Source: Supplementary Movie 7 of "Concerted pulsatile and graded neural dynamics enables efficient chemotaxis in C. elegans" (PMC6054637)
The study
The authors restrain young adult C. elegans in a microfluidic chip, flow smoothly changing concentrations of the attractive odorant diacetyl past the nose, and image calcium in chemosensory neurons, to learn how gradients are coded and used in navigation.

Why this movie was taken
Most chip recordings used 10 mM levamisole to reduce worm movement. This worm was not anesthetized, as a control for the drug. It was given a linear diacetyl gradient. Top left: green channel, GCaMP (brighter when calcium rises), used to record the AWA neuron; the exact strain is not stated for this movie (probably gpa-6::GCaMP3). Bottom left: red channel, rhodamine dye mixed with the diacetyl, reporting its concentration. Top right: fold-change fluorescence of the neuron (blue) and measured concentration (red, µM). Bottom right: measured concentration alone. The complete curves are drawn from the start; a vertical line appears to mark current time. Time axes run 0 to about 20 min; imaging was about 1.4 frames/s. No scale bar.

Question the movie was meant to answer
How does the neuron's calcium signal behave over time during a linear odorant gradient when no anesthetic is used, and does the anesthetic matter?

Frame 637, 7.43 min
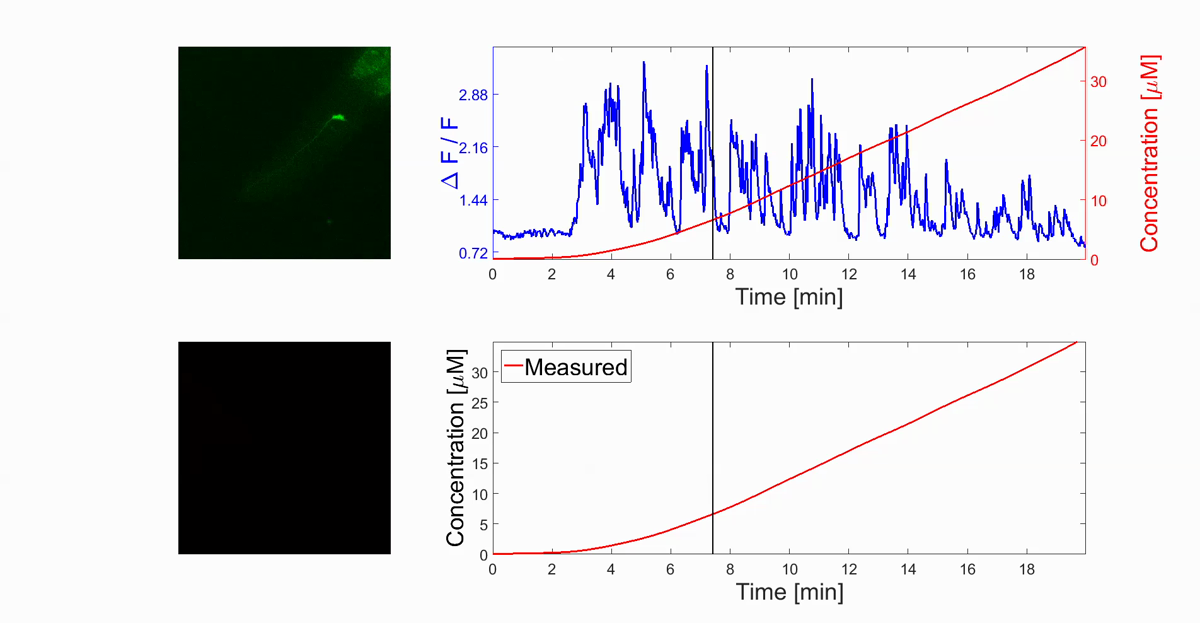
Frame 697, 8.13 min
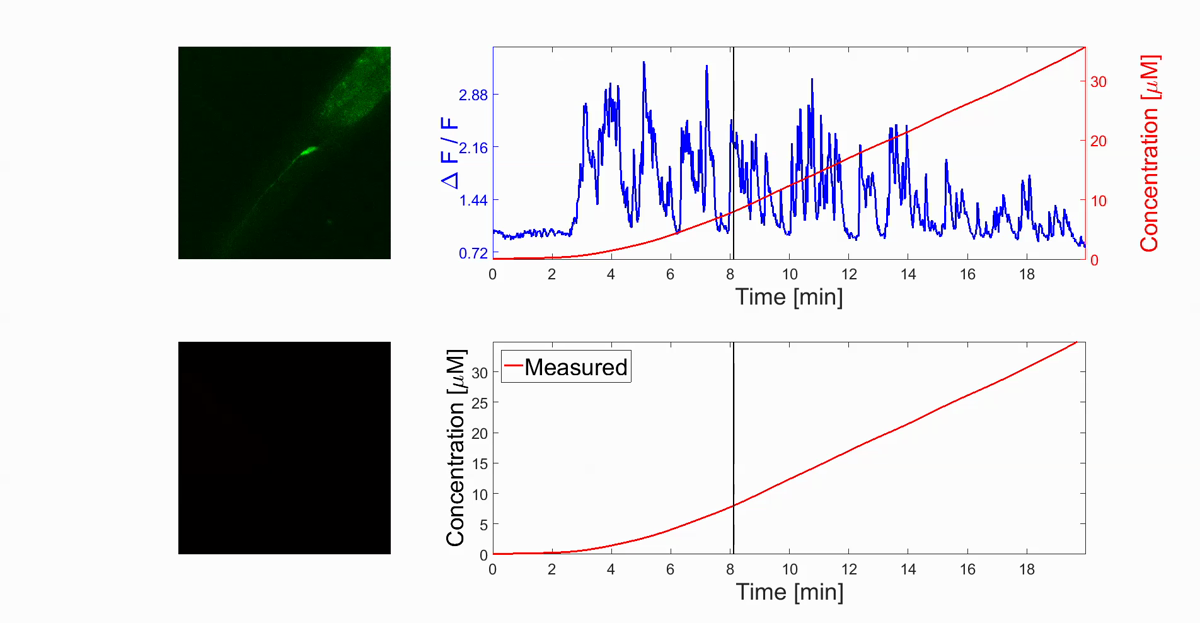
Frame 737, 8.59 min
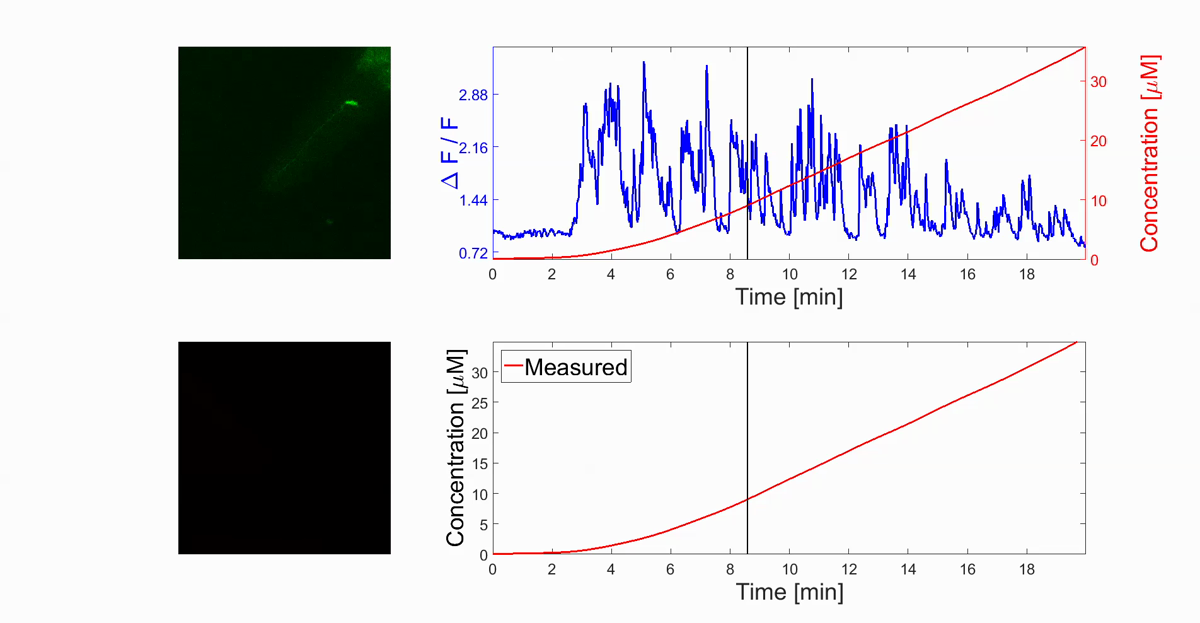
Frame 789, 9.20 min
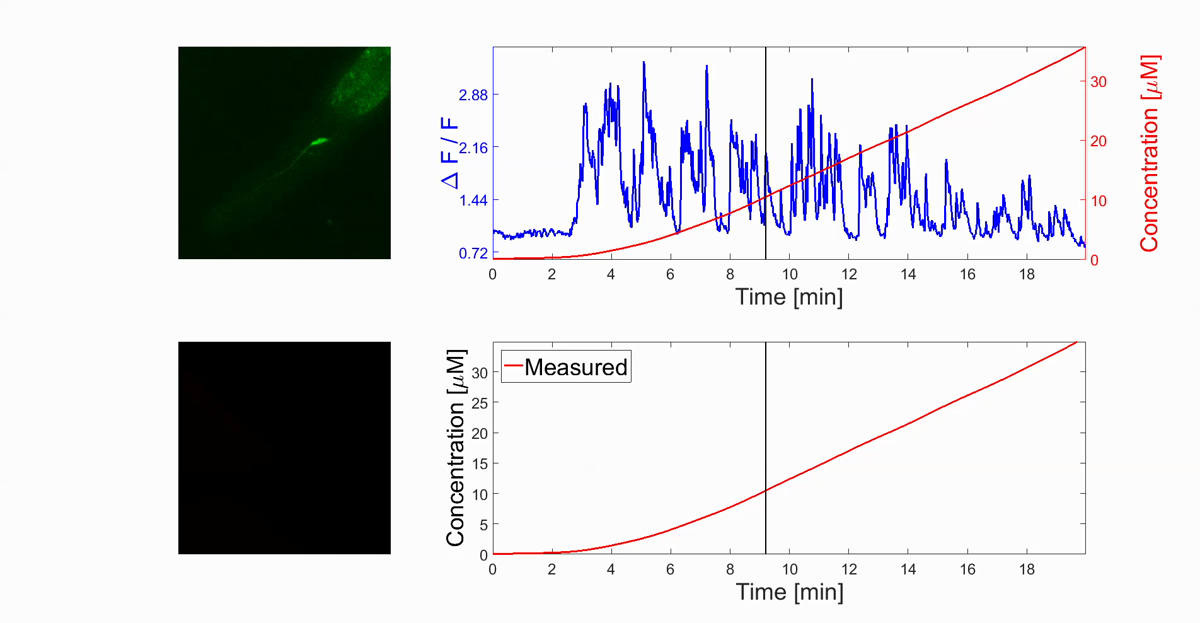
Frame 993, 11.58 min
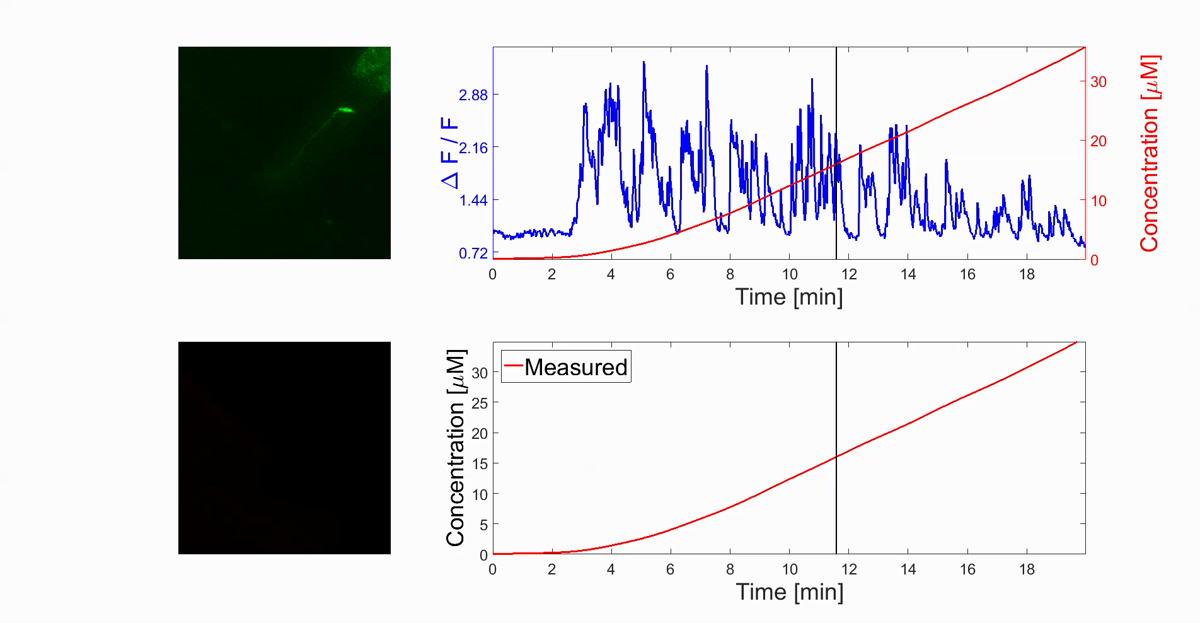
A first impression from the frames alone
AWA pulses depend on which side the head bends to, not on how strongly it bends. Seen: AWA is repeatedly near baseline while the dendrite is curled to one side (about 6.2, 7.7, 9.9, 12.1, 13.1, 15.0 and 16.6 min). Strong bends to the opposite side go with pulses (about 5.1, 7.2, 8.8, 15.3 and 17.9 min), and straight postures also go with firing. The two bends are similar in size but pair with opposite states, so straightness is not the variable. Exceptions: AWA fires through a silent-side curl after about 10 min, begins recovering while still curled near 16.9 min, and is silent in both bends at the end. Before odor, either bend left GCaMP near 1, so simple optics is unlikely, though those frames are few. Inference: dorsal/ventral head motor or stretch feedback onto a sensory neuron, AWA output steering the head, or a side difference in odor reaching the nose. Bend and calcium change within seconds, so their order is unresolved. The background treats AWA as driven by odor alone, and drugged worms would hide this link.

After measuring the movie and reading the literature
Odor-neuron calcium follows which way the head bends
In one undrugged worm in rising odor, calcium in the AWA smell neuron fell at 8 of 8 sustained head curls to one side and rose at 8 of 8 returns, for a reason this movie cannot settle.

The tests that would settle this could not be run: there is no second undrugged chip worm, no reference dye in AWA, and no bending in constant odor. What follows is one animal.

The first reader's observation holds there. The head moves freely in the flow channel, and AWA calcium follows the side to which it bends. I measured signed bend in every decoded frame against the plotted GCaMP and my own soma photometry. The plotted curve runs 3.7 s ahead of the images.

With the slow decline removed, bend and calcium correlate at 0.52 overall and 0.71 at 3-10 min. Unsigned bend explains half as much variance. At 35-50 degrees the median is 1.15 on one side and 2.49 on the other; deeper bends went only to the silent side. From 3 to 15.5 min, 54 of 62 silent frames lie in silent-side bends, a third of all frames. Calcium fell at 8 of 8 entries and rose at 8 of 8 exits, though exits start low.

The link is loose. Only 6 of 9 curls in that period reach baseline. The neuron fires inside the curl near 10.3 min and stays above 1.5 through the one near 11.1 min. After 15.5 min silence is as common straight as curled.

Simple optics is unlikely: bending before odor left the signal flat, in few frames, and body autofluorescence ignores bend. My photometry agrees where the soma is visible.

The cause is untested. I lean to reafference: the swing moves the nose along the channel, and AWA responds to the change in odor. Bend and nose position correlate at -0.92, so the movie cannot separate them. A ten percent local difference crossed in two seconds would swamp the slow ramp. Yet no standing gradient was shown: dye at the nose is lower in silent curls (0.84 vs 1.05 of channel), but fixed sites on both sides match, and Methods describe one mixed stream. Stretch or motor-copy gating, or AWA steering the head, remain possible; order is unresolved at 2.1 s.

Two levamisole worms pulse with nearly still heads, so pulses do not need bending. A free-crawling worm showed no relation, but that measurement was poor. The paper's motion control for this movie uses axial displacement only (Supplementary Fig. 15d) and its drug comparison pulse size and interval (Supplementary Fig. 16). Neither would reveal a side effect of bending. The nearest paper I opened reports head-orientation gating of odor signals in RIA (PMC6325537); what remains is the same kind of dependence in AWA, once.

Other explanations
1. PROPRIOCEPTIVE OR MOTOR-COPY GATING OF AWA, about 22%. For: side-specific, fast, could be odor-gated; a posture gate upstream of RIA is proposed (PMC6325537); no dye gradient demonstrated. Against: firing inside sustained curls (10.1-10.5 and 11.1 min); no effect before odor (few frames). Pulses in near-still levamisole worms show gating would only modulate.
2. AWA ACTIVITY STEERS THE HEAD, or both share a brain state, about 15%. For: bend s.d. 14.5 deg before odor, 22-29 after; in several entries calcium is already declining a frame before the bend. Against: correlation peaks at 0 to +2 s, bend simultaneous or first; the 9.74 min curl starts from an already low state. Order is unresolved.
3. OPTICS, focus or ROI, about 5%. Against: flat before odor, flat autofluorescence, own photometry agrees where available, dendrite brightens too. No AWA reference dye, so not fully excluded.
4. CHANCE between two slow signals, about 3%: shift p 0.002-0.007, 8/8 each way, but one animal.
5. NOSE TOUCH to wall or fleck, about 5%: the first curl (4.3 min) is shallow and away from the fleck.

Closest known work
NEAREST OPENED: PMC6325537 (keyword passages), gate-and-switch model for RIA. Same: restrained worm with free head in a chip; odor responses depend on head orientation; a posture gate proposed upstream of RIA. Differs: RIA interneuron, isoamyl alcohol steps, and no AWA recording in the passages read. LEFT AS NEW: a bend-side dependence seen in AWA itself, in one worm, during a slow diacetyl ramp, cause unknown.
PMC13246447 (opened, keyword passages): head curvature encoded in head-steering neurons; AWA not mentioned in the passages found.
PMC13661047 (opened, keyword passages): sensory ON/OFF clusters separate from SMD dorsal/ventral clusters.
Abstract only: PMC8139836 (corollary discharge in AIY), PMC6010301 (SMDD stretch sensing), PMC6894930 (AWA to AIA, no posture).
Searches cover titles and abstracts of open papers, so absence is weak evidence.

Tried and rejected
Brightest-spot soma tracking failed when the soma left view; replaced by mask-guided tracking, 449/567 frames valid. First event count was doubled (16 each); corrected to 8 and 8. Axial advance of the nose: weak (r=0.23); depth past the wall R2 0.06. Unsigned bend: half the variance. Body autofluorescence as optical confound: flat. Standing dye difference between sides: not found at fixed sites. Movie 2: segmentation inadequate. Ordering within seconds: unresolved at 2.1 s with a 3.7 s curve offset. Dorsal vs ventral side cannot be read. Could not be run here: repeat in a second undrugged chip worm, AWA reference dye, constant-odor or no-odor bending, imposed bending, finer dye imaging at the nose.

